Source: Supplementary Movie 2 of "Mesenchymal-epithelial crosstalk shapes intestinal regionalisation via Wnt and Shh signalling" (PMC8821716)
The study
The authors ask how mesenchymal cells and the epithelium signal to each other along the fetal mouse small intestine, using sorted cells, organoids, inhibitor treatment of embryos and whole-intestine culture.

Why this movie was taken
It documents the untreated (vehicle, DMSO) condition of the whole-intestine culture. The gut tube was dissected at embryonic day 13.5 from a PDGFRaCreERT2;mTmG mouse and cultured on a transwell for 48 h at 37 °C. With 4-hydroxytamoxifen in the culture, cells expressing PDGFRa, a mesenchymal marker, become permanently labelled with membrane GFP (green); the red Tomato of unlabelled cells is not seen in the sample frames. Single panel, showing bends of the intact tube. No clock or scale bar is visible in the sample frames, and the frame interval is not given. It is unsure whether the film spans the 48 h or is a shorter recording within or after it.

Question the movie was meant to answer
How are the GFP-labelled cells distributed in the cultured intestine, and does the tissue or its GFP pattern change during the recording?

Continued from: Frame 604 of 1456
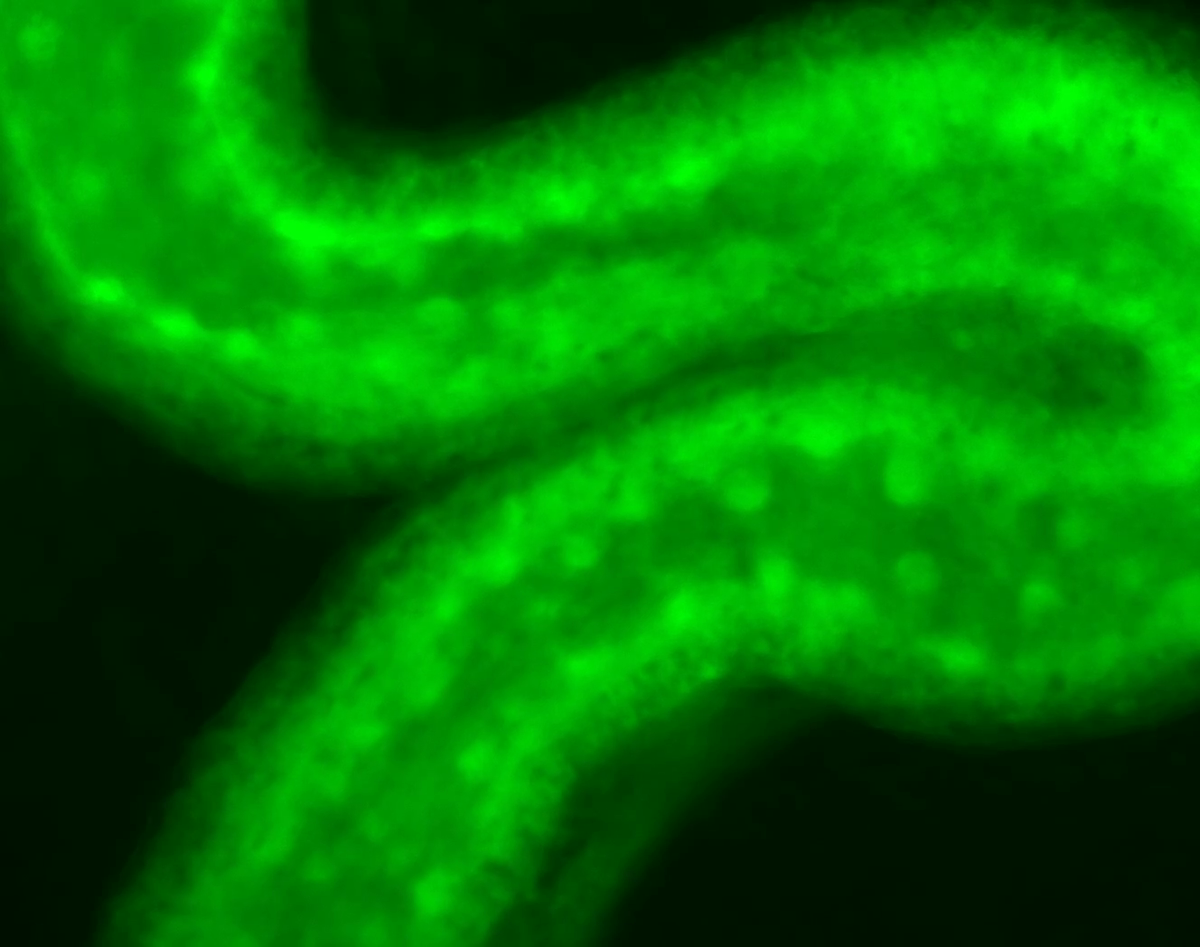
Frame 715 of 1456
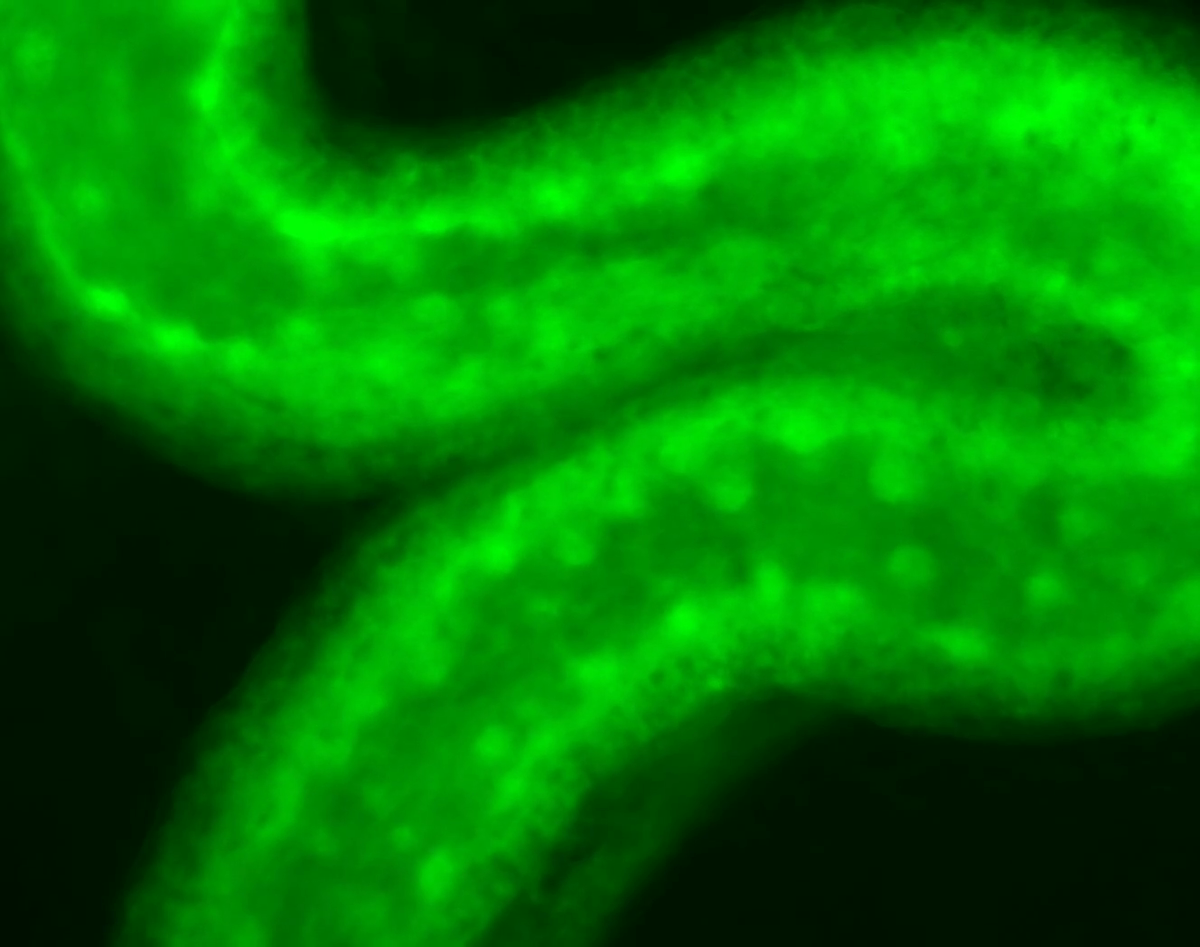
The contraction finishes its passage down the lower limb and releases. The far segment is tightest early in the interval, its borders visibly drawn in, and the tightest point moves outward along it before the whole stretch widens again. Behind it, the wall just beyond the bend relaxes: farther clusters slide back toward the bend quickly in the first half, then stall and slip slightly back, so the wall between them ends shorter. Circular muscle squeezing each stretch in turn, followed by recoil, accounts for this order.

On the hairpin side, opposite walls behave differently. Clusters along the wall facing the hairpin's inside drift steadily away from the turn with the edge of the turn itself, while those on the opposite wall scarcely move. Uneven muscle tone around the tube, or passive bending or rotation, would produce this shear.

At the upper limb's bend, the outer-curve band moves outward while the inner-curve band holds, so relaxation or filling continues. By the end both limbs are widely relaxed. The clusters keep their order without clear new labelling.

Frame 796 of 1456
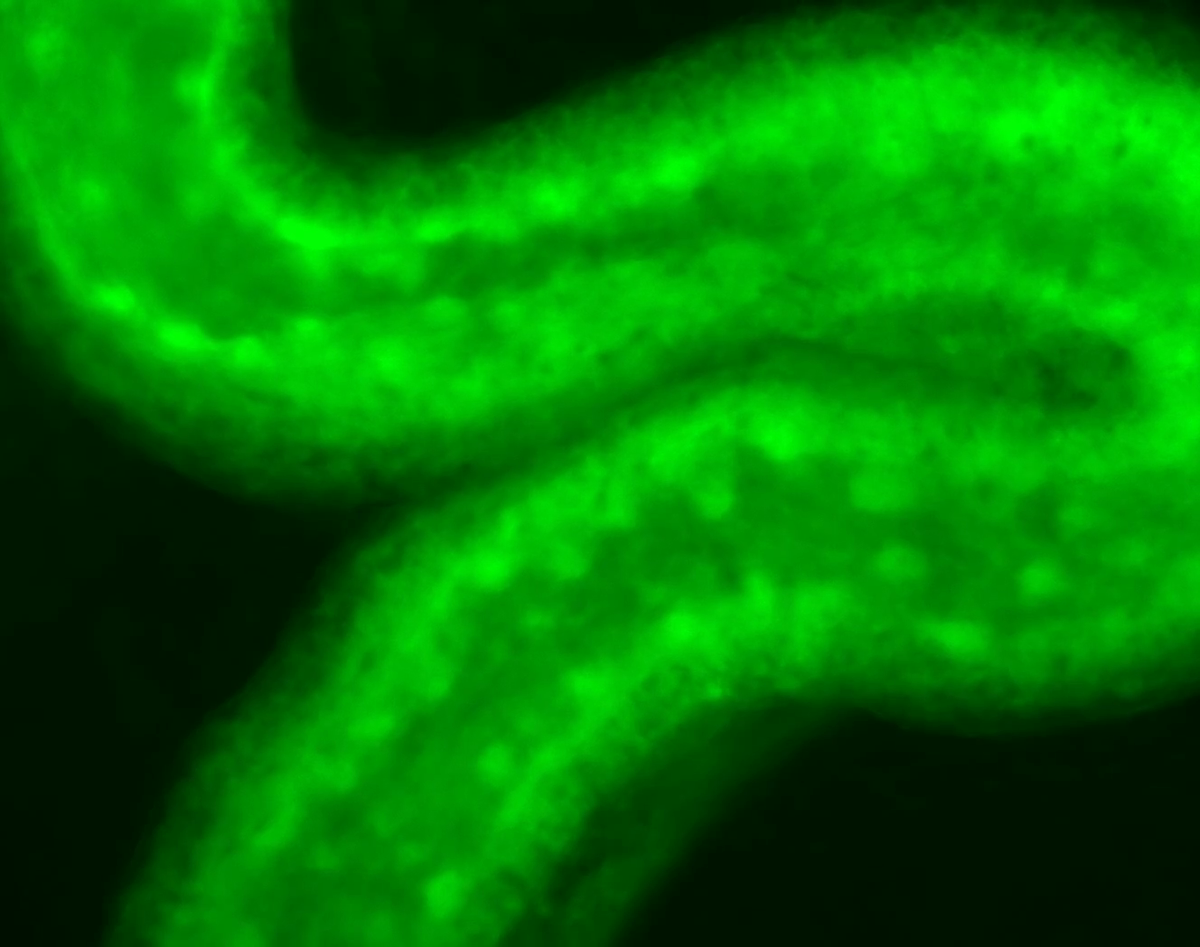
The hairpin side of the lower limb is probably contracting. Subepithelial clusters on opposite walls move toward each other, the core between them narrows by about 8%, and the wall bordering the cleft draws inward. Here both walls converge, unlike the preceding shear, which better fits circular muscle squeezing that segment. Most of it tightens together, so no direction of travel can be read. Clusters from there to just beyond the bend also shift away from the turn, mostly in the later part of the interval.

Farther along the limb, clusters slide away from the bend and both sides of the tube swing the same way, toward the inner curve, with almost no change in width. That segment is probably being pushed and bent passively by the contraction upstream rather than filling.

The upper limb's bend gradually tightens again, chiefly because its inner-curve band and border press inward while the opposite band moves less; bending may contribute. The stretch from there to the hairpin stays wide. The clusters keep their order, with one broadening probably through a change in depth, and no clear new labelling appears.

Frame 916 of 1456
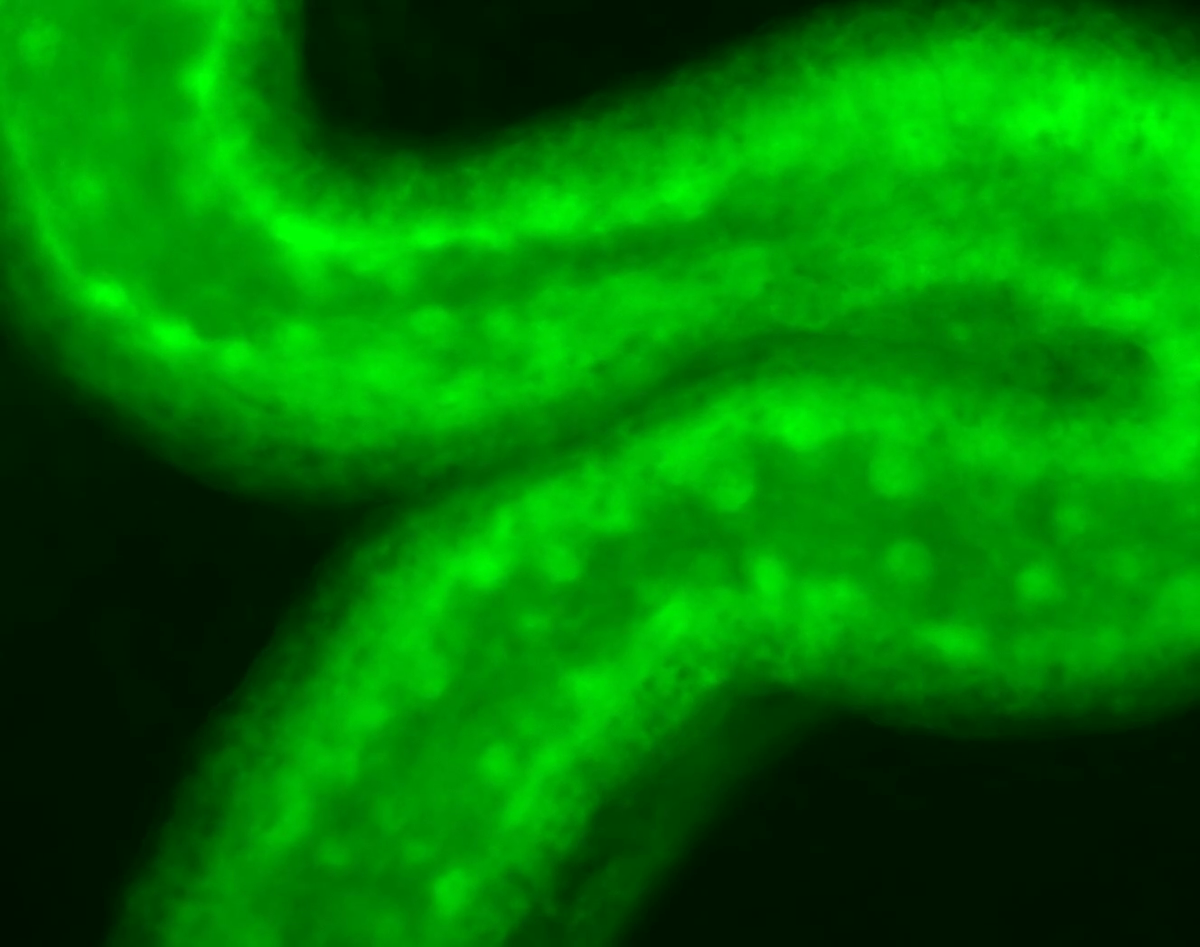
Contraction passes along the upper limb from the hairpin toward its bend, through a stretch that was relaxed in the previous interval. The hairpin end tightens first, and the squeeze then moves along the free wall, which dips inward more than the opposite band; neighbouring spots there spread apart lengthwise. By the end the hairpin end is widening while the stretch nearer the bend is still tight. Circular muscle squeezing and lengthening each segment in turn fits, although the uneven inward movement leaves room for bending. The bend itself follows its own timing: it reaches its tightest point early in the interval and then relaxes, before the wave could have reached it, so it probably contracted independently.

On the lower limb's hairpin side, the previous contraction releases. Bend clusters move toward the hairpin, mainly in the second half, while farther ones scarcely move; opposite walls separate, so the segment shortens and widens. Just beyond the bend, the wall begins to narrow and lengthen.

Several clusters appear rounder and crisper, probably through a change in depth, since their order persists without clear new labelling.

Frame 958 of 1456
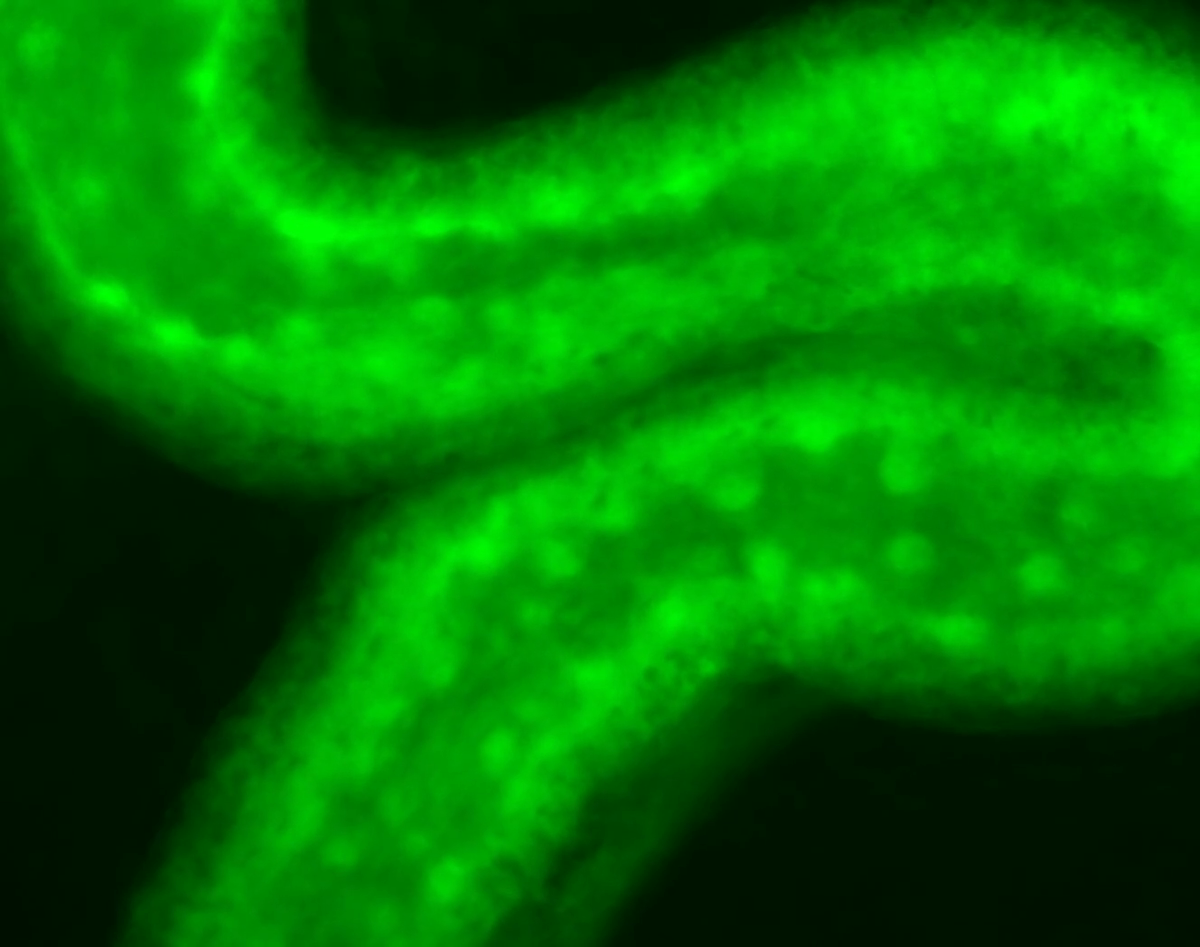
The lower limb contracts strongly just beyond its bend, and the squeeze is moving onto the bend itself, toward the hairpin. The wall past the bend is tightest near the end of the interval while the bend is still closing, having lost about 8% more of its width. Clusters on the cleft-side wall at the bend slide toward the hairpin, so the wall between them and those past the bend stretches. Farther along the limb, both borders also draw inward and the wall lengthens slightly, so a second segment is starting to squeeze. Circular muscle contraction fits both, with bending adding some one-sided movement.

The upper limb's contraction between its bend and the hairpin is releasing. Its free wall eases outward with the band beneath it, and bright points along that band draw closer together. The opposite band follows in the same direction, so some sideways bending accompanies relaxation. Mesenchyme toward the upper limb's far end stays still, ruling out drift of the culture.

The clusters keep their order, without clear new labelling.

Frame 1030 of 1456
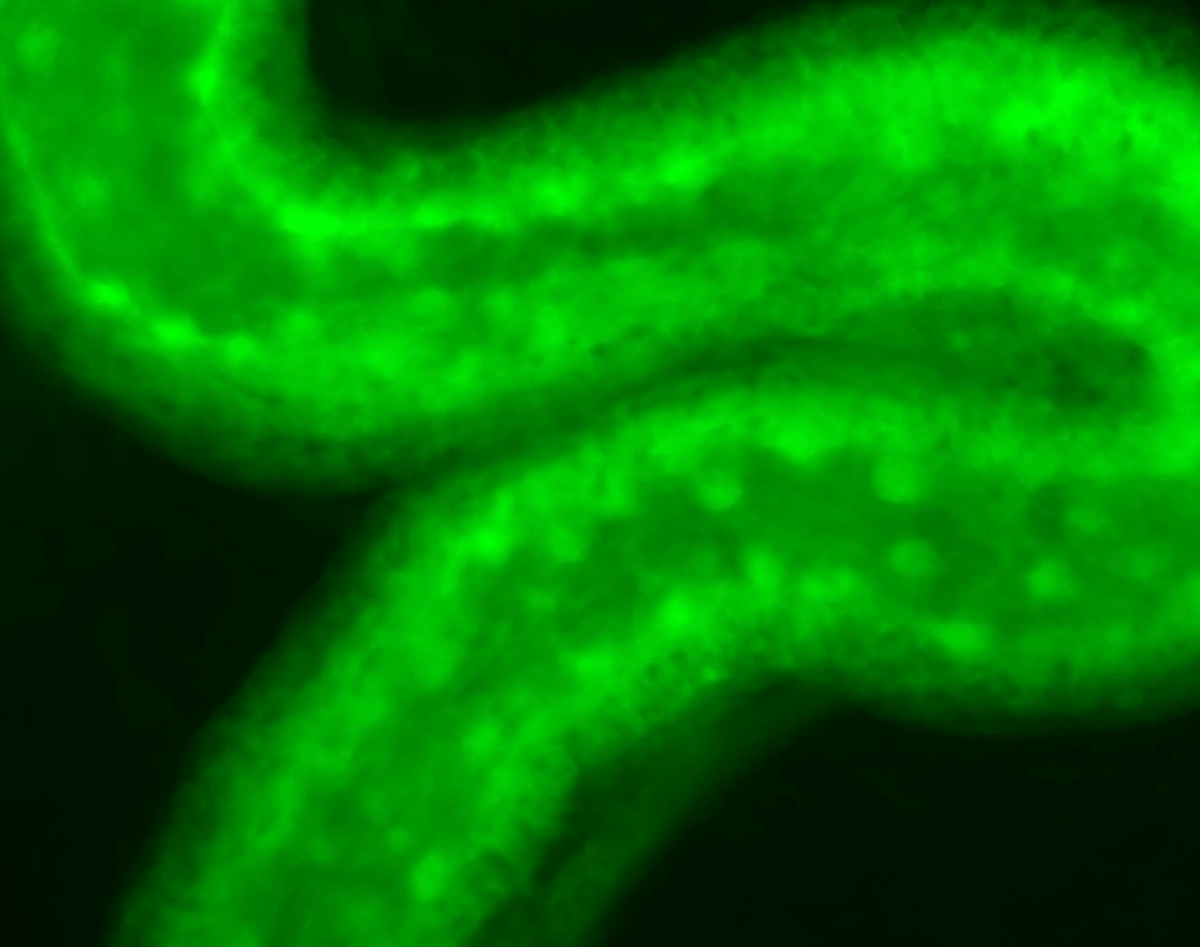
Two constrictions run along the lower limb toward the hairpin. The squeeze that began beyond the bend now closes the bend itself and then the adjoining hairpin-side wall, while the stretch it started in widens again. Bend clusters move away from the turn and those nearest it move toward it, so the wall between them lengthens, and the cleft-side wall presses into the core more than the free wall. Meanwhile the far segment reaches its tightest squeeze, first at its far end and later nearer the bend. A contraction conducted along circular muscle explains this order better than simultaneous tone or passive bending.

The direction is opposite to the earlier waves of this limb, so its contractions have no fixed polarity. In cultured mouse gut, muscle calcium waves also start at random points and spread both ways [PMC11458798].

The upper limb's free wall eases slightly outward beside its bend and both its segments are relaxed. Some clusters soften, probably through depth changes, but the mesenchymal pattern persists without clear new labelling.

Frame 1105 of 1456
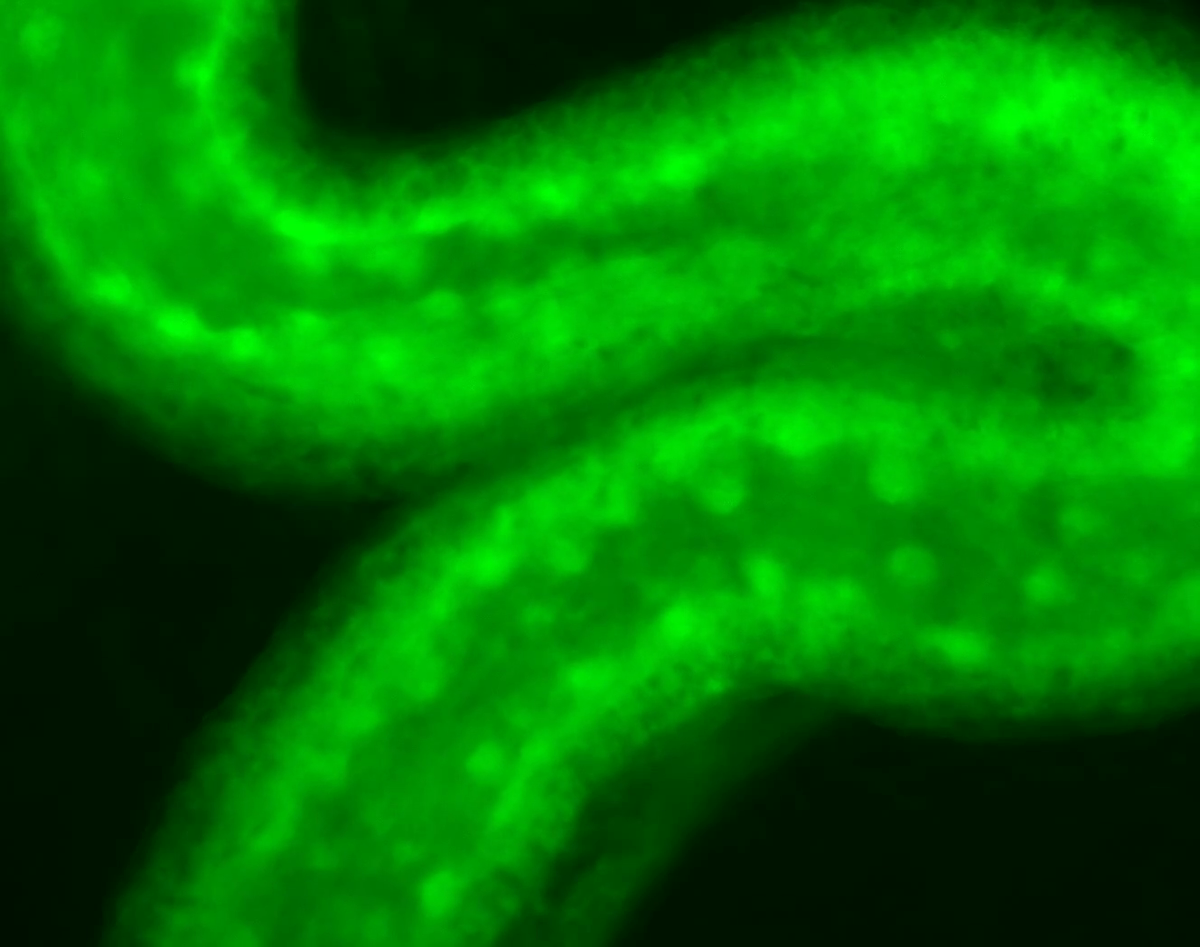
The upper limb's bend is probably contracting again, losing about 9% of its width. The outer-curve band moves inward first, and the inner-curve border and band, after easing outward, press in late in the interval, so the core closes from both sides. Over the whole interval the two sides contribute similarly, which fits circular muscle tone better than sideways displacement.

The lower limb relaxes nearly throughout. Clusters nearest the turn move back toward the bend, closing their spacing, while those on the free wall ease outward and the cleft-side ones nearly hold their place across the tube. The bend and the far segment also widen, the latter by about 11%, as its strong squeeze is released. Beyond the bend, clusters slide away from the turn, mainly in the second half, stretching the wall behind them without much narrowing, so this movement is probably recoil of the relaxing far segment.

A cluster beyond the bend becomes crisper, probably through a depth change. Cluster order persists without clear new labelling, so the mesenchyme is still strained rather than repatterned.

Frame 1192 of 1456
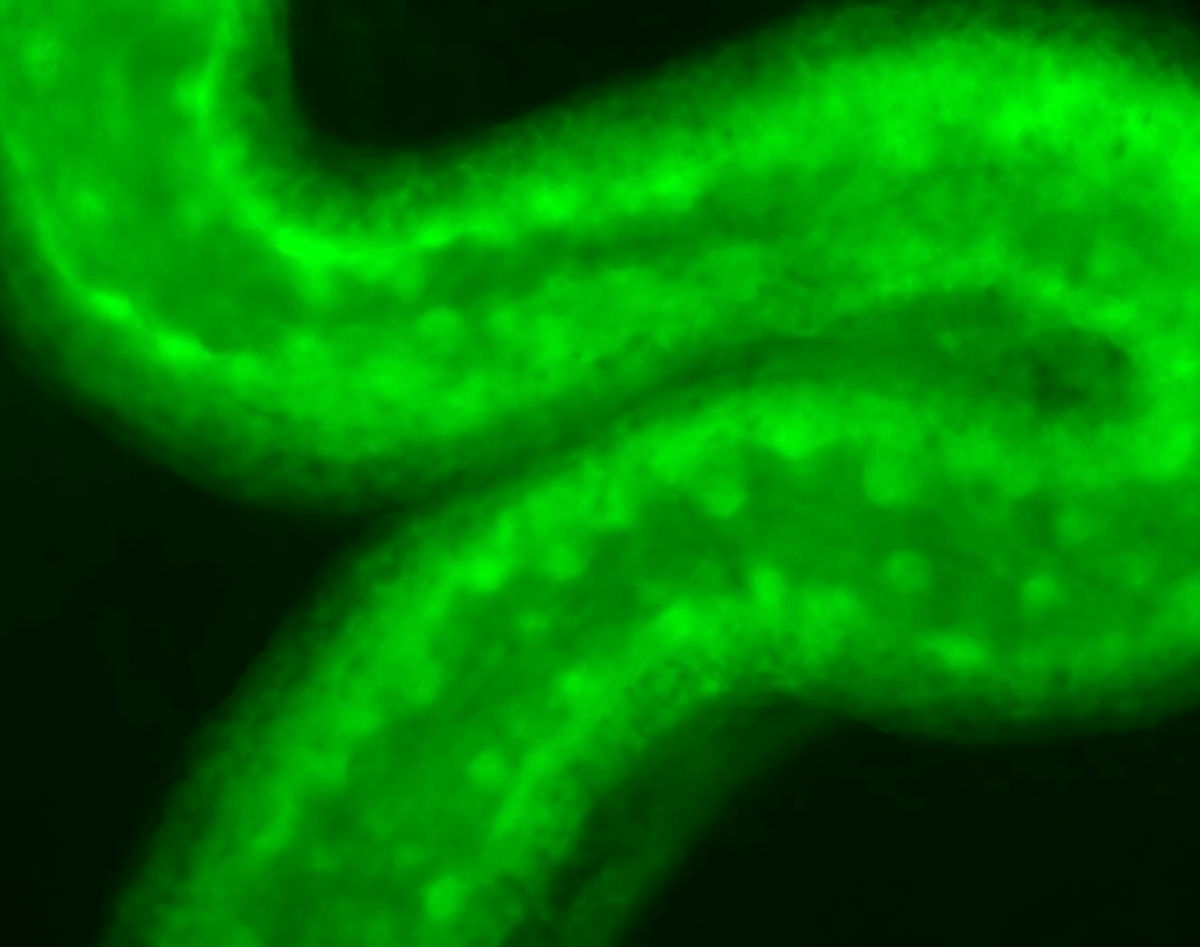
The upper limb's bend passes the peak of its contraction and relaxes while swinging toward its outer curve. It is tightest just after the interval begins; then the inner-curve and opposite labelled bands both move toward the outer curve, the opposite band slightly farther, so the core reopens by about 4%. The swing happens mostly early, then almost stops, and fades toward the hairpin, so the whole culture is not drifting. Release of circular muscle explains the widening, while the shared movement is probably a passive swing driven by uneven muscle tone around the tube or tension from a neighbouring segment. Late in the interval the stretch between the bend and the hairpin begins to narrow.

The lower limb's hairpin side stays relaxed: clusters nearest the turn edge toward the bend and those on the free wall ease outward, with little net change in width. The far segment widens a little further, and clusters beyond the bend barely shift. A few hairpin-side clusters soften, probably through depth, but their order and labelling persist, so the mesenchyme is still carried by the moving wall.

